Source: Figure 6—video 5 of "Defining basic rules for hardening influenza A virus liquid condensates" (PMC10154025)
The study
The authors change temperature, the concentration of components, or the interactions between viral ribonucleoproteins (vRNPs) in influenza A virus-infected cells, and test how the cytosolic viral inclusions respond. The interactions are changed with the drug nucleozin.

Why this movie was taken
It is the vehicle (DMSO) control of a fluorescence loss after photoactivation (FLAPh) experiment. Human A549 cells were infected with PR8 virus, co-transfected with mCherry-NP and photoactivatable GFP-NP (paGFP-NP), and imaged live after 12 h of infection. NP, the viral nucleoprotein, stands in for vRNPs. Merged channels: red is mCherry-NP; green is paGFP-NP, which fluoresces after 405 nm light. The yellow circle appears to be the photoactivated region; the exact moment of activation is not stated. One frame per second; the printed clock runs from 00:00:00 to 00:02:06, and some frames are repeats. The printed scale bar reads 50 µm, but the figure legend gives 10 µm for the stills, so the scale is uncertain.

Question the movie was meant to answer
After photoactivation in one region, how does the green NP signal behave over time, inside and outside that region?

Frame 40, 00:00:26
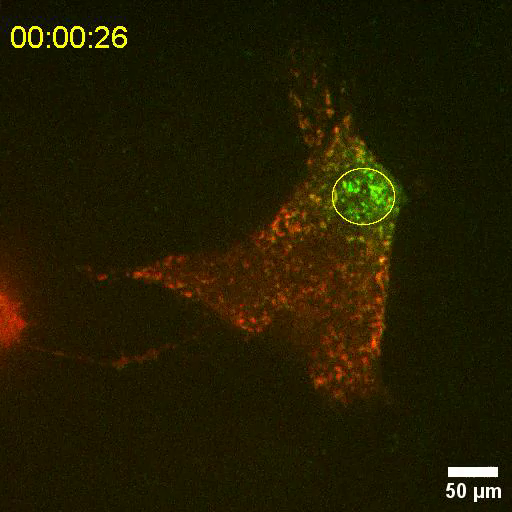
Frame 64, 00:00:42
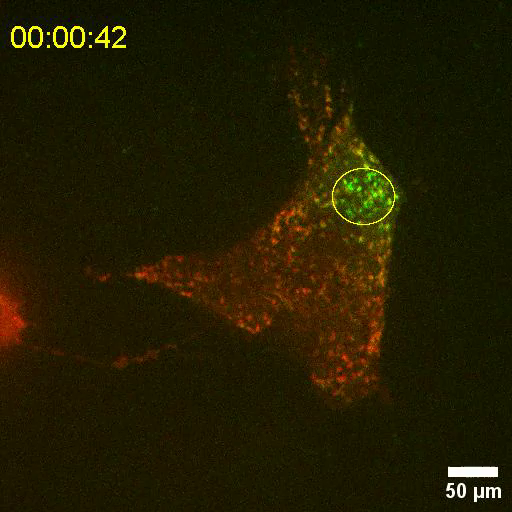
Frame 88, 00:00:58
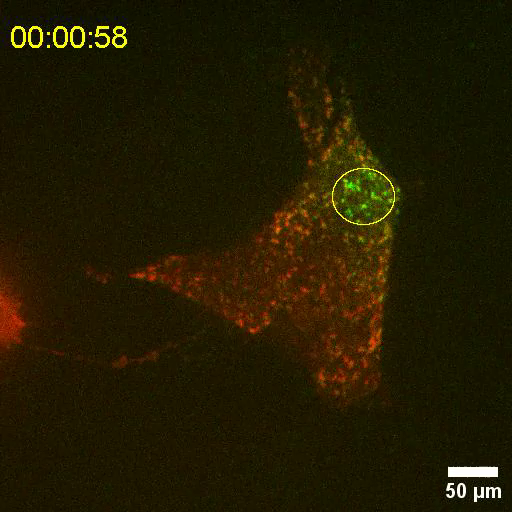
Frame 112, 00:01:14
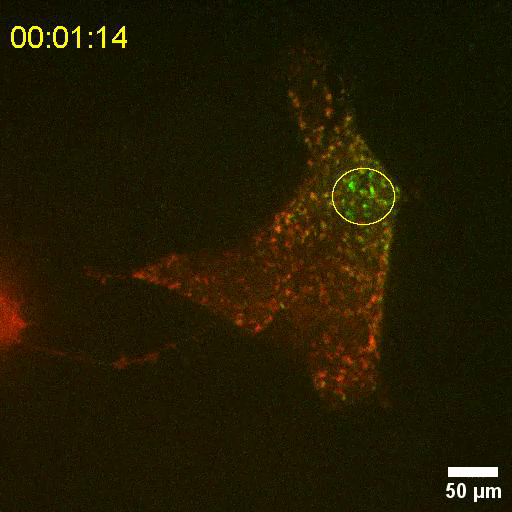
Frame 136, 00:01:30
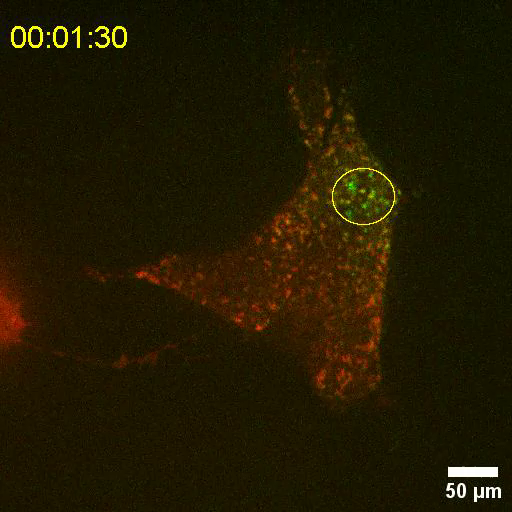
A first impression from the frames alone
A fixed, paGFP-NP-rich cluster keeps its marked NP longer than its neighbours and carries little extra mCherry-NP. Seen: the cluster holds its place while neighbouring puncta shift, and it dims more slowly than the region as a whole. Unlike most bright puncta, it has little mCherry-NP above the surrounding cytoplasm. Established: liquid vRNP inclusions normally move, fuse and exchange material. Inference: this may be a slowly exchanging NP body in an untreated cell, such as an aggregate, an NP store outside the Rab11 network, or an inclusion anchored at an ER exit site. If so, a liquid population could already contain a few hardened or separate members. The low mCherry-NP might mean the two tagged NPs partition differently, or that mCherry is quenched or degraded in an acidic or autophagic compartment, although GFP usually suffers more from acid.

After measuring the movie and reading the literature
A lasting viral-protein spot lacking its red partner
In one untreated flu-infected cell, one spot of light-activated green viral nucleoprotein stays in place and dims about half as fast as the rest of the marked region, though not slower than every neighbouring spot, and it shows no clear local build-up of the red version of the same protein.

What cannot be settled comes first. The evidence is one cell with one clear spot, its cause is untested, and the only other two-colour cell available, treated with nucleozin, shows no such spot (0 of 1).

In this control cell light-activated NP leaves the marked region within two minutes, as expected of liquid inclusions. The first reader pointed to a lingering spot that seems to lack red NP. The authors' separate-channel movies of the same cell let this be checked without colour mixing.

The low red is real in 8 of 8 windows: green excess 90-119, red excess -8 to +1, against a median red/green ratio of 0.28 in 58 other punctum-windows, of which 6 are also red-poor, all from one dimmer spot. A punctum closer to the printed ring reaches +49 red, so the channel could have shown it. Red was already low before activation, so the pulse did not bleach it, and no green peak existed before it. Against a clean gap, the merged movie gives slightly positive red later (up to +9), a 3-px search finds up to +18, and other spots have intermediate ratios.

The slow loss needs narrowing. Up to 60 s, 6-19% of core pixels are clipped. Afterwards the spot halves in about 81 s and the rest of the region in 42 s, but two of seven other sites, both with mCherry, kept as much or more (0.70 and 0.86 against 0.66), perhaps through refilling. Holding still is ordinary: its 0.8 px jitter lies within the 0.3-1.6 px of others, its net shift is among the larger ones, and it began as several puncta.

So one unusual feature remains: a paGFP-NP-rich, mCherry-NP-poor body. I favour a reporter-dependent NP assembly (about 45%), since tag-dependent condensation is documented for other proteins. A hardened ordinary inclusion (about 20%) is less likely, because nucleozin inclusions carry both colours. A separate compartment, immature mCherry, and codec effects or ordinary ratio variation stay open.

Fig 6 and the text average whole regions and do not describe this spot; the Fig 5 image was not opened, only its legend and text. The group's 2019 paper already reported that inclusions differ in FRAP recovery and that a few resist hexanediol. Slow members of a liquid population are therefore known; what is left is the colour mismatch, in one cell and at most two spots. It suggests one practical caution: normalising paGFP-NP to mCherry-NP assumes both tags mark the same bodies, which at this spot may fail.

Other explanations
(a) Gel-like or hardened vRNP inclusion among liquid ones, about 0.2. For: slow loss; the same group reported incomplete FRAP and hexanediol-resistant inclusions without nucleozin. Against: nucleozin inclusions carry both colours; mCherry-bearing neighbours kept signal equally well, so slow loss and low red are not tied.
(b) Anchored body or separate compartment (ER exit site, autophagic or acidic body, non-vRNP NP store), about 0.15. For: stays put. Against: so do most tracked spots; acid normally dims GFP more than mCherry (established knowledge). No marker.
(c) Newly made NP with immature mCherry, about 0.05; untested.
(d) Display, codec or optical artefact, or the tail of ordinary ratio variation, about 0.15. For: clipping, coarse red blocks, small positive red in the merged movie and within 3 px, intermediate spots. Against: other puncta in the same area show red.
(e) 405-nm bleaching of mCherry: rejected, red was already low. Pre-existing autofluorescence: rejected, no green peak before the pulse. Light-induced autofluorescence: not excluded, unlikely at this brightness.

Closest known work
Nearest: PMC6456594 (opened). Same: influenza NP inclusions of one condition vary in exchange, some recover slowly and incompletely by FRAP, a few resist hexanediol, and the authors suggest some become gel-like. Differs: one NP colour at a time in those assays, FRAP not FLAPh. Left as new: only the colour mismatch, in 1 cell.
PMC12796366 (opened): fluorescent tags change condensation; mCherry reduces and EGFP/EYFP enlarge or aggregate some proteins. Influenza NP does not appear in the passages read.
PMC7252288 (not opened; opening seen): tag choice alters P-granule protein dynamics.
PMC10154025 (source, opened): bulk FLAPh only.

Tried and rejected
Local mCherry bleaching by the pulse: red low beforehand. Misregistration: offset about 1 px. Repeated frames: removed. Cell-wide green total as bleaching control: failed, went negative (mask too large, background decay); far-cell basal signal used instead. Immobility as the distinguishing feature: position SD unrelated to red/green ratio (rho -0.04, p=0.88, N=16 tracks). Longer tracks had lower red/green ratio (rho -0.64, p=0.008, N=16), but detection favours bright green and tracks split, so not relied on. A third track with ratio ≤0 at (214,368) is dim (green excess 27) and was not among the red-poor windows of a check, so it is not counted.

